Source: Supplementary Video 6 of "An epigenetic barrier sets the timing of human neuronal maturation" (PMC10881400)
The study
The authors make cortical neurons from human pluripotent stem cells in a synchronised way, follow how they mature over weeks in culture, and test what chromatin regulators do in the timing of that maturation.

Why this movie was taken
It belongs to a set comparing neurons whose progenitors were briefly exposed to different inhibitors or to DMSO alone. Here WA09 (H9) progenitors received the DOT1L inhibitor EPZ004777 (4 µM) from day 12 to day 20; the drug was then removed and neurons were generated. They were infected at day 25 with lentivirus encoding the calcium sensor GCaMP6m (brighter when calcium rises) and imaged live at day 40. Single panel, one field of view, widefield epifluorescence, 10× or 20× objective, no added stimulus mentioned. Intensity is shown in false colour, apparently from dark blue (low) through cyan, yellow and red to white (high). The printed clock runs from 00:00 to 03:40, apparently min:s; the legend says about 200 ms per frame for 800 frames, which would be shorter. No scale bar.

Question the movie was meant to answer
What spontaneous calcium activity do these neurons show, in which cells, how often, and how is its timing related between cells?

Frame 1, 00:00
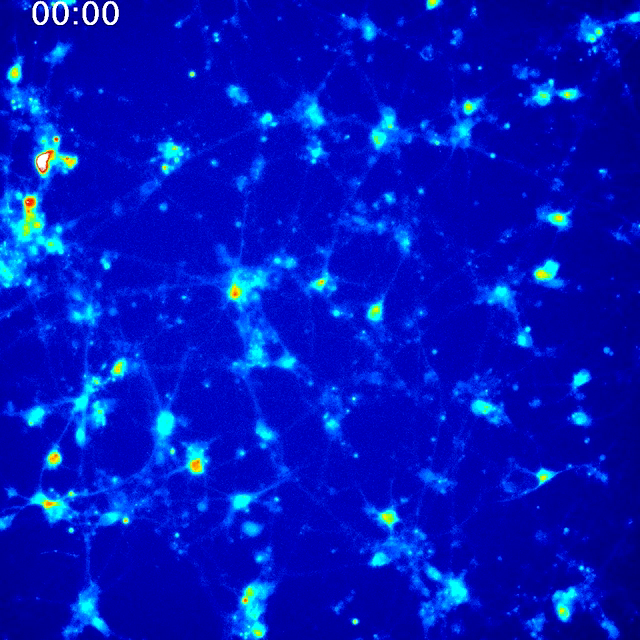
These are human cortical neurons at day 40, gathered in small clumps and as scattered single cells, with thin neurites running between them. When such a neuron fires, depolarisation opens voltage-gated calcium channels; calcium floods the soma, binds GCaMP6m and brightens it, then pumps and exchangers clear it over a second or more. Young neurons may fire from their own intrinsic excitability or be driven by synaptic input, and in cultures generally, events shared by many cells suggest working connections. DOT1L methylates histone H3 at lysine 79. It was inhibited only in the progenitors, so any effect on firing now would have to be carried through neurogenesis, probably as a changed chromatin or transcriptional state. With no control panel here, the movie can show the activity pattern but not how the drug changed it.

At this moment most somata carry a low to moderate signal, their neurites are faint, and a few cells stand out, above all one saturated cell body beside the crowded clump at one edge. A single frame cannot tell whether these cells are mid-transient, express more sensor, or are unhealthy with persistently high calcium. Small bright round bodies may be debris from dying cells. Only changes over time will identify active neurons.

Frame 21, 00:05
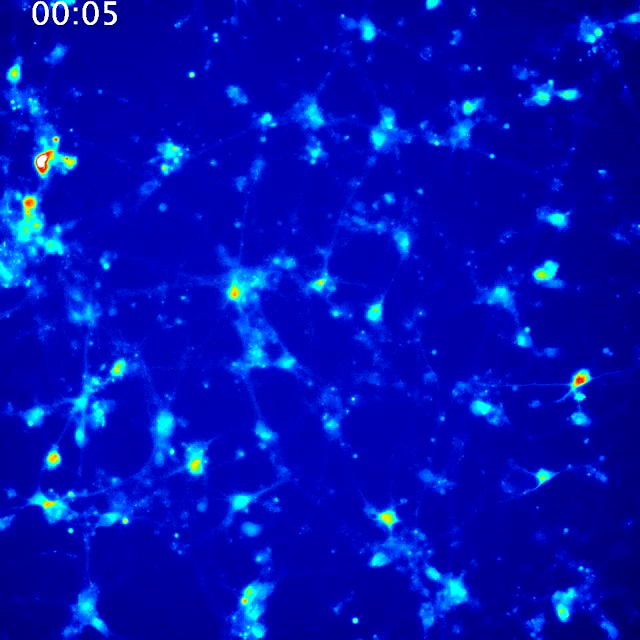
One neuron is firing repeatedly while most of the culture stays quiet. Its soma, unremarkable at the start, brightens within about a second, fades over the next three without returning to baseline, then jumps to a higher level by 00:05. The quick rise and slower decay fit calcium entering through voltage-gated channels during a spike or short burst, then being cleared. The second event probably adds to calcium left from the first. Its neurites brighten with the soma, including a long thin process reaching toward a neighbouring cell group, as expected if depolarisation spreads through the whole cell.

A small body touching its dendrite brightens in step with the soma. It is probably a swelling of that process, although a tightly coupled cell is possible. The separate cell beyond it and the group the long process approaches do not respond visibly, so there is no clear sign yet of recruited partners. A distant soma brightens more weakly at about 00:02, without an obvious link. Many other somata dim slightly together, perhaps from bleaching. The saturated cell stays bright without a transient, so its brightness is not a brief spike.

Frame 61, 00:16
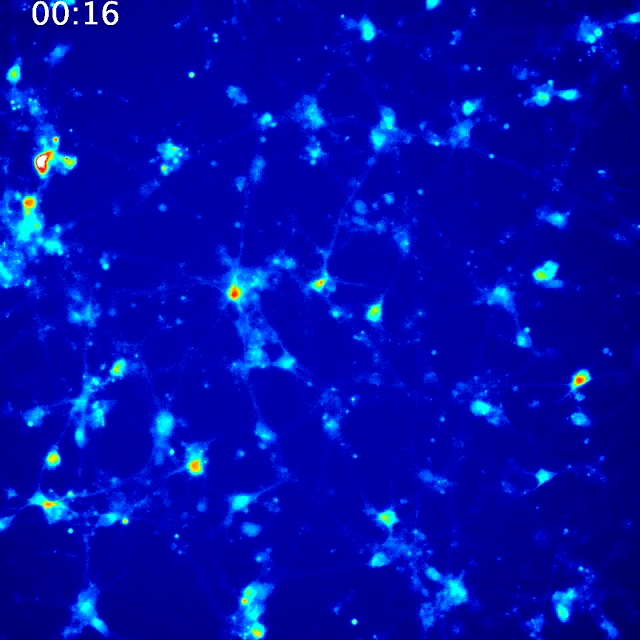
Several neurons are now active, but mostly at different moments, so this looks like staggered, cell-by-cell firing rather than a network burst. The repeat-firing neuron dims by 00:08, then has two more calcium rises, at about 00:11 and 00:14, the latter its strongest yet. Its neurites light up again. Recurrence every few seconds could reflect intrinsic pacemaking or ongoing synaptic drive. The neuron below it, whose processes were visible at 00:05, has its own rise around 00:09–00:11, before the first of these events, and is falling by 00:14, which argues against that neuron being driven by it.

Elsewhere, single somata flare and recover: one in an upper clump at 00:08, another near the upper edge at 00:13, and an elongated upper cell at 00:14, whose transient is already decaying by 00:16. A neuron with a long process beside the large central neuron starts to brighten slowly from about 00:12, before the elongated cell fires, so that cell did not start it. The large central neuron is only slightly brighter at 00:16, within its ongoing fluctuations. The saturated cell stays high, so its signal is sustained.

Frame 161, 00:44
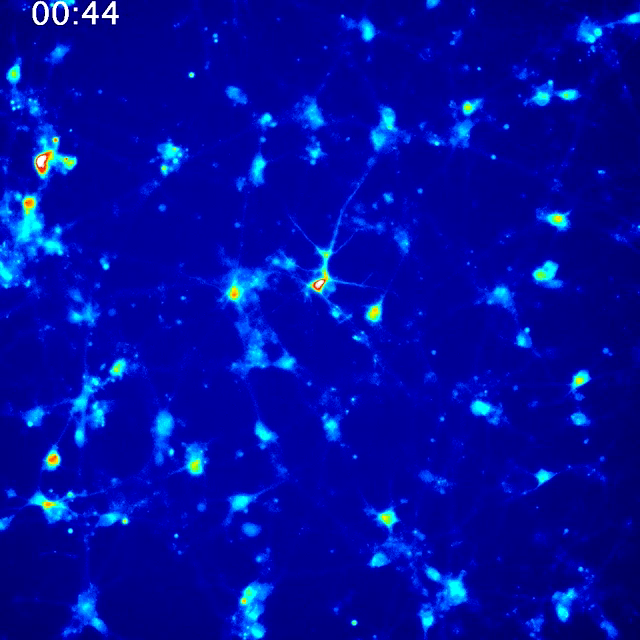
One neuron has built up to a strong, prolonged calcium event while its neighbours keep their own timing. The cell with the long process, beside the large central neuron, brightens in small steps up to about 00:35, then jumps at 00:36 and again at 00:39. Its soma saturates, and its thick process, branch point and fine neurites fill, with renewed neurite peaks at about 00:41 and 00:44. The elongated cell's transient at 00:14 halved in about two seconds, so an event this long probably reflects repeated firing or sustained depolarisation rather than one spike. The early ramp could be increasing spike rate or slowly accumulating calcium. Signal throughout the arbor suggests that channels in the neurites open too, though synaptic input could contribute.

The large central neuron, in the clump to its left, has a separate broad rise that peaks at about 00:23–00:25 and is subsiding by 00:30, before the big event. One upper soma is bright at 00:21–00:30 and recovers by about 00:33, an upper right-edge neuron peaks at 00:28, and the elongated cell fires repeatedly between 00:26 and 00:37 and again at 00:44. The repeat-firing neuron keeps flaring every few seconds. Activity remains staggered, with no event shared by the whole culture.

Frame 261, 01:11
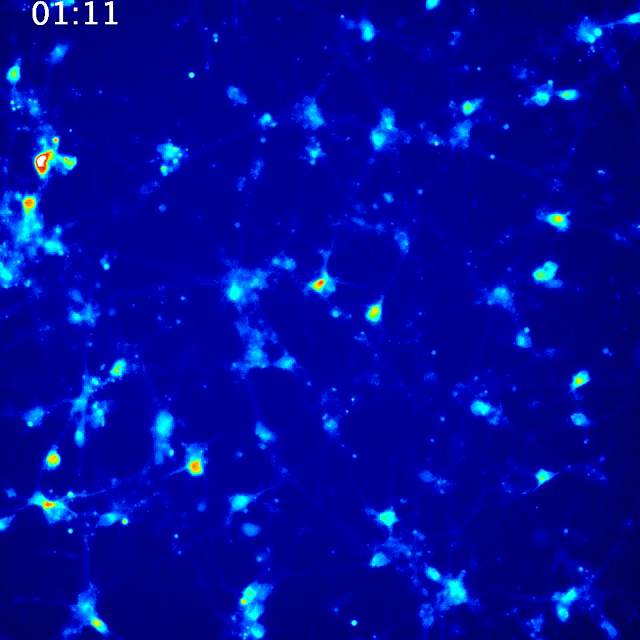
The neuron that had been strongly active is recovering, but it fires again on the way down. Its fine neurites are fading at 00:48 while the soma is still saturated, and the soma drops by about 00:51. A new bout at 00:54–00:57 refills the neurites and briefly re-saturates the soma. After it the neurites are back near their starting level by about 01:02, but the soma only creeps down and is still elevated at 01:11. Thin processes have more membrane per volume, so pumps and exchangers probably clear them faster. The somatic tail suggests slow clearance from a large volume, residual firing, or calcium released from mitochondria or other stores.

The large neuron in the clump to its left and a star-shaped cell below were already tonically bright before 00:44, and both fall over 00:45–00:52, about when the strongly active neuron first declines. The elongated cell above simply finishes a brief transient. A shared loss of drive is possible, but it is one coincidence, and these cells did not start together. The repeat-firing right-edge neuron has a run of separate events every few seconds from 00:47 to 01:07, and a bottom-edge cell bursts at about 00:49, 01:03 and 01:11. No culture-wide burst appears.

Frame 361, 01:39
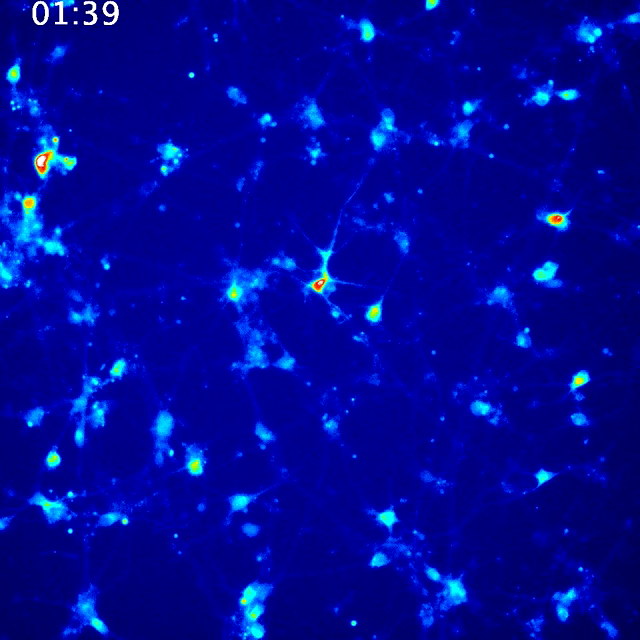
The recovering neuron has entered a second prolonged calcium event, so its first was not a one-off. A short bout at 01:13–01:16 fills its neurites and lifts the soma, which then settles at a moderately raised level. At 01:22–01:24 the soma saturates and the thick process, branch point and fine neurites fill again. The soma is still saturated in places at 01:39, while the neurites have faded only slightly. This onset is steeper than the earlier ramp, and such a plateau probably needs sustained depolarisation or a dense spike train. Intrinsic bursting could explain the recurrence, but synaptic drive is not excluded.

Its near neighbour below keeps fluctuating on its own schedule, dipping at about 01:28 and rising again at 01:31, with no jump at the plateau's onset. The large clumped neuron to its left starts climbing at about 01:15, before the plateau, and peaks at 01:27, so the plateau cannot have started that rise. The upper right-edge neuron flashes at 01:12, stays near baseline until about 01:28, gives small transients, then jumps at 01:38. A bottom-edge cell fires at 01:32, and the repeat-firing neuron continues. Several lower-left cells dim. Long and short events thus recur in individual cells, with no culture-wide burst.

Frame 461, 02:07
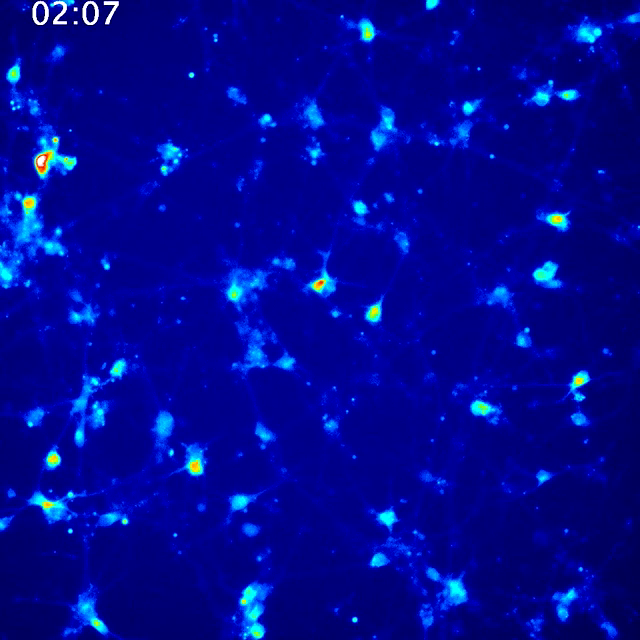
Individual neurons are showing different firing modes: slow, tens-of-seconds events, repetitive trains and isolated transients. The upper right-edge neuron dips just after 01:39, then climbs unevenly to saturation at about 01:46–01:53 and falls in a series of flickers by 02:02. The central neuron with the long process stays bright in the soma, but its neurites fade by 01:44 and then refill again and again, roughly every two to three seconds. Its soma rises and falls in step, but more shallowly. The long plateau is therefore probably a train of short bouts whose somatic calcium never fully clears between them.

By contrast, one cell within a right-side clump has a small rise at 01:52 and a large flare at 01:58 that is mostly gone by 02:02, while its clump-mates barely change. A small cell below centre fires at least four times between 01:42 and 01:56, a train rather than two isolated events.

At 02:02–02:07 several separated cells rise: the central neuron's lower neighbour, a small soma above it that jumps at 02:03 and stays up, a bottom-edge cell, and the repeat-firing neuron, whose neurites light up. With so many cells firing independently, an overlap of this size is expected by chance, and most cells do not join.

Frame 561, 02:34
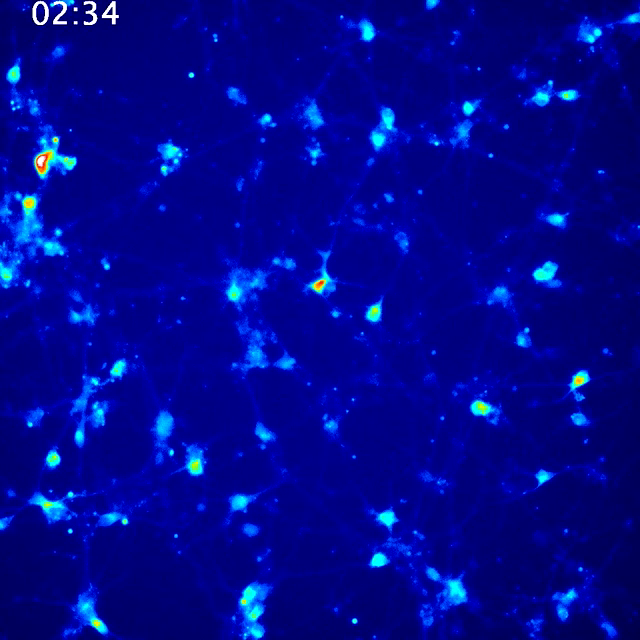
The central neuron is still firing in bouts on top of persistently high somatic calcium. Its neurites pulse every few seconds until about 02:13, fall quiet through 02:15–02:19, then fill at 02:20, 02:24 and repeatedly from about 02:29. The soma follows each bout without visible delay but less deeply, dipping and recovering where the branch point nearly empties. The soma is dimmer now than at 00:44, so sensor or display saturation is unlikely to explain its shallow changes. Slower clearance from its larger volume is more likely, so the neurites report each bout better.

The upper right-edge neuron also fires strongly at 02:20–02:24. A soma in the upper clump, toward which the long process runs, comes back up from a dip at 02:17–02:19, before the 02:20 bout, so it was not recruited by it.

The cells that were brighter at 02:07 diverge. The small soma above the central neuron falls over several seconds and is at baseline by 02:16, while the repeat-firing right-edge neuron produces a new event about every four or five seconds. A bottom-edge neuron enters a sustained train from 02:09 that is still running at 02:34. A left-side cell flares at 02:13 and a left-edge soma at 02:29. Firing remains staggered, with no culture-wide burst.

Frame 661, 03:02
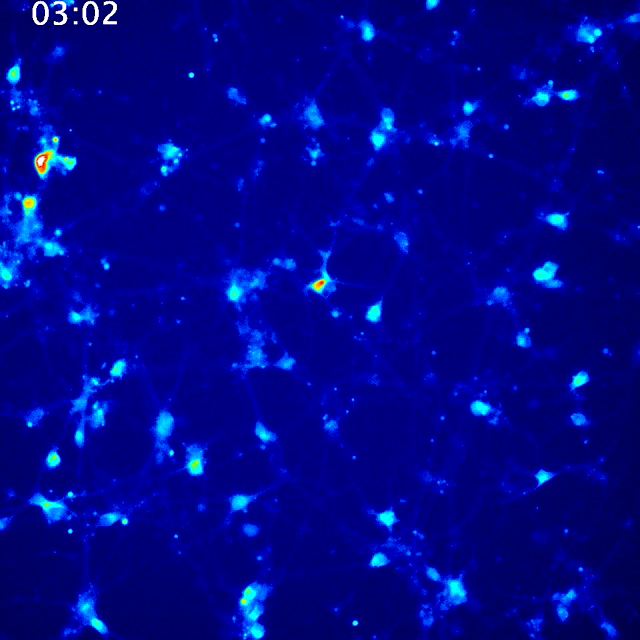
The central neuron is still firing in bouts over a high somatic plateau. Its neurites peak about every two to four seconds, fall nearly empty at 02:46–02:49 while the soma dips only partly, then rebuild through 02:52–02:56 and keep pulsing to 03:02. At 02:51 a small bright body lying along its long process, near the upper clump, lights up abruptly and fades over about ten seconds. The earlier bouts, including stronger ones, did not light it this way, and it fades while they continue. It therefore probably belongs to another cell or is a locally active swelling rather than a partner driven by each bout. One soma in the clump flares separately at 03:00.

The upper right-edge neuron has one brief event at 02:38–02:40 and stays low afterwards. A lower neuron spikes to saturation at 02:48, when the central cell is quietest, and halves in about three seconds, probably after a brief burst. A left-side soma fires at 02:44 and 02:50, and the left-edge soma stays active through a run of smaller rises. The central cell's lower neighbour declines slowly from about 02:45, consistent with falling firing rate or gradual clearance. Activity remains cell-specific, with no network burst.

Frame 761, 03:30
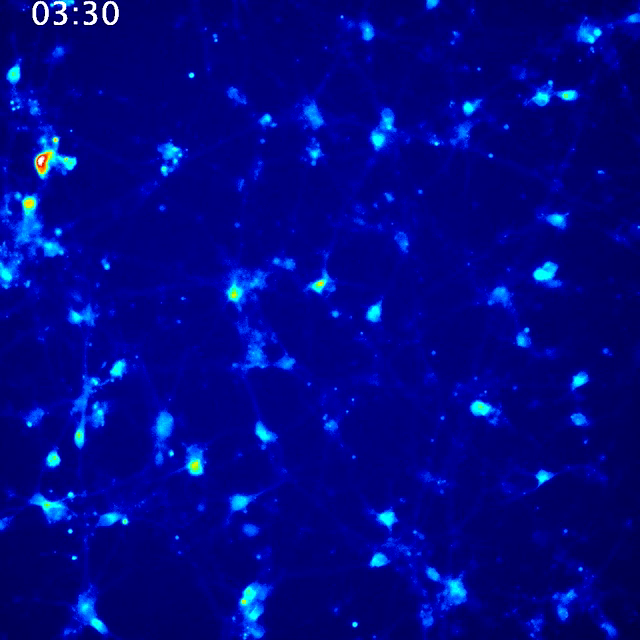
The central neuron is finally coming off its long calcium plateau as its bouts weaken and stop. Its neurites still pulse about every two seconds through 03:15, with shrinking peaks, and give a last clear pulse at 03:19. Its soma, which had only dipped between earlier bouts, declines steadily from about 03:15 and keeps a modest signal at 03:30. Somatic calcium falling once neurite refilling ceases supports the idea that repeated firing sustained the plateau. Why it stops is unclear, perhaps activity-dependent potassium currents or less synaptic drive.

The repeat-firing neuron near the right edge flares at 03:05–03:07, lighting a long thin process, partly recovers by 03:11, then rises to a higher peak at 03:13 with smaller events up to 03:25 before returning to baseline by 03:29. Its events do not match the central cell's faster pulses. A cell in a right-side clump starts rising at about 03:12 and peaks near 03:14, overlapping that flare, and a lower neuron also rises at 03:13. Other cells take separate turns: a left-side cell at 03:08, a lower-middle neuron at 03:19, a left-side soma at 03:20, and an elongated lower-left cell with its process at 03:24. The large clumped neuron brightens from about 03:23. Firing stays staggered, without a culture-wide burst.

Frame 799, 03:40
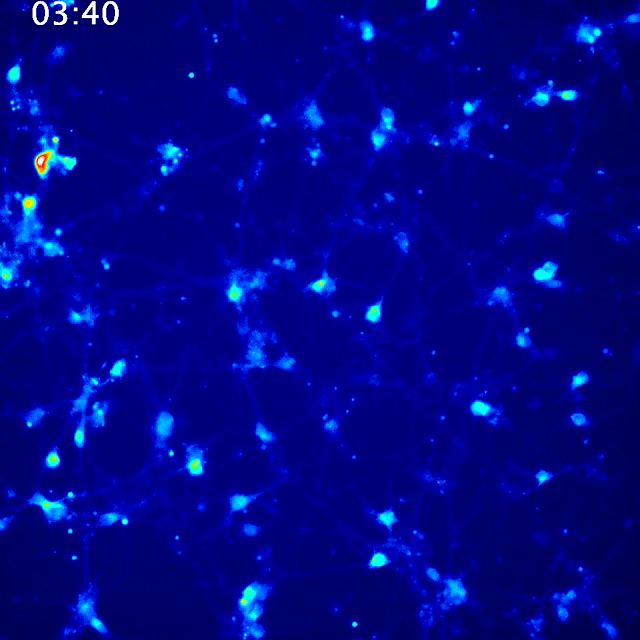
The central neuron has fallen quiet: its neurites do not refill after 03:30, and its soma drifts down to about the brightness it had at the start of the movie. Its neurites had been pulsing every two to four seconds, so a silence this long is several missed bouts and probably marks the end of the train, though a later restart cannot be excluded.

Other neurons take turns in brief events. An upper soma flares at 03:30 and decays over several seconds. The large clumped neuron to the central cell's left is in a fluctuating rise that peaks again near 03:31 and fades by 03:37. A left-side soma flares at 03:32–03:34 and has recovered by 03:37, while a star-shaped lower-left neuron stays raised from 03:30 to 03:35 and then dims. Their overlap could be shared input, but most neighbours do not join. A left-edge soma rises at 03:38, and the central cell's lower neighbour brightens modestly from about 03:34. The right-edge repeat firer shows only weak rises.

Over the whole movie, these neurons are spontaneously active, with single transients, repetitive trains and a few long plateaus, mostly staggered. No culture-wide burst appeared; whether DOT1L inhibition shaped this needs comparison with DMSO across many fields.

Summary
These day-40 human cortical neurons show calcium activity without any added stimulus. Depolarisation probably opens voltage-gated calcium channels, GCaMP6m reports the entry, and pumps and exchangers then clear it. Roughly two in five bright bodies in the field showed clear transients, at their own times. One right-edge neuron fired through most of the movie, about 40 events with a typical spacing of four to five seconds. Others flared singly, such as a clumped cell at 01:58 and a lower neuron at 02:48, or fired in trains, such as a bottom-edge cell from 02:09.

A central neuron behaved differently. Its calcium ramped up from about 00:12, jumped at 00:36–00:39 to fill soma and arbor, and partly recovered by 01:11, with an extra bout at 00:54. After a short bout at 01:13, a second long event began at 01:22. From about 01:46 its neurites pulsed, mostly every two to four seconds, while the soma stayed high, probably a train of firing bouts. The pulses stopped at about 03:19 and the soma then declined. An upper right-edge neuron also had slow events, saturating at about 01:46–01:53. No culture-wide burst appeared. Gradual dimming across the field probably includes bleaching.

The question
Largely answered for this field. Active cells are scattered and very unequal: from one event to about 40 in the movie, with around a dozen typical of those that repeat. The printed clock sets these intervals; the legend's approximate 200 ms would shorten them by about a quarter. Rises in different cells overlapped no more than expected from independent timing, so no network synchrony is detectable, though weak coupling or very fast relations remain possible. The companion DMSO movie also lacks culture-wide bursts, with slight pairwise correlation, whereas the EZH2-inhibitor movie shows many cells rising together about every nine seconds. Thus this imaging can reveal network bursts when they occur. In other human stem-cell cortical cultures, network behaviour emerges near 30 days and becomes regular and synchronous over the next 30 (PMC6761148), so staggered firing here could be an early network stage. One field per condition cannot show whether DOT1L inhibition changed firing, and no marker identifies the cell types.

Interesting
1. The central neuron's neurites pulsed deeply while its soma, in step with them, changed less (01:46–03:19). Thin processes may clear calcium faster; in cultured hippocampal neurons, depolarisation-evoked signals were faster in dendrites and larger and slower in the soma (PMC9795003). A saturated soma is a poor explanation for the later part, because it was then dimmer than in its earlier events. Faster imaging with a lower-affinity sensor and patch recording would test this.

2. That neuron kept its calcium high for nearly two minutes through repeated bouts. It could be an intrinsic burster, a cell with stronger synaptic drive, or a stressed cell. I am confident in the pattern but not the mechanism. Glutamate and GABA receptor blockers would test synaptic drive, and tetrodotoxin would test dependence on sodium spikes; staining afterwards could identify the cell.

3. The left-edge cell stayed saturated in every frame without a transient, even in its unsaturated margin, and faded only slowly. It may be failing to control calcium, or overexpressing the sensor; strong or prolonged GCaMP expression can itself disturb neurons (PMC9699699). A viability dye and a ratiometric calcium sensor would distinguish these.

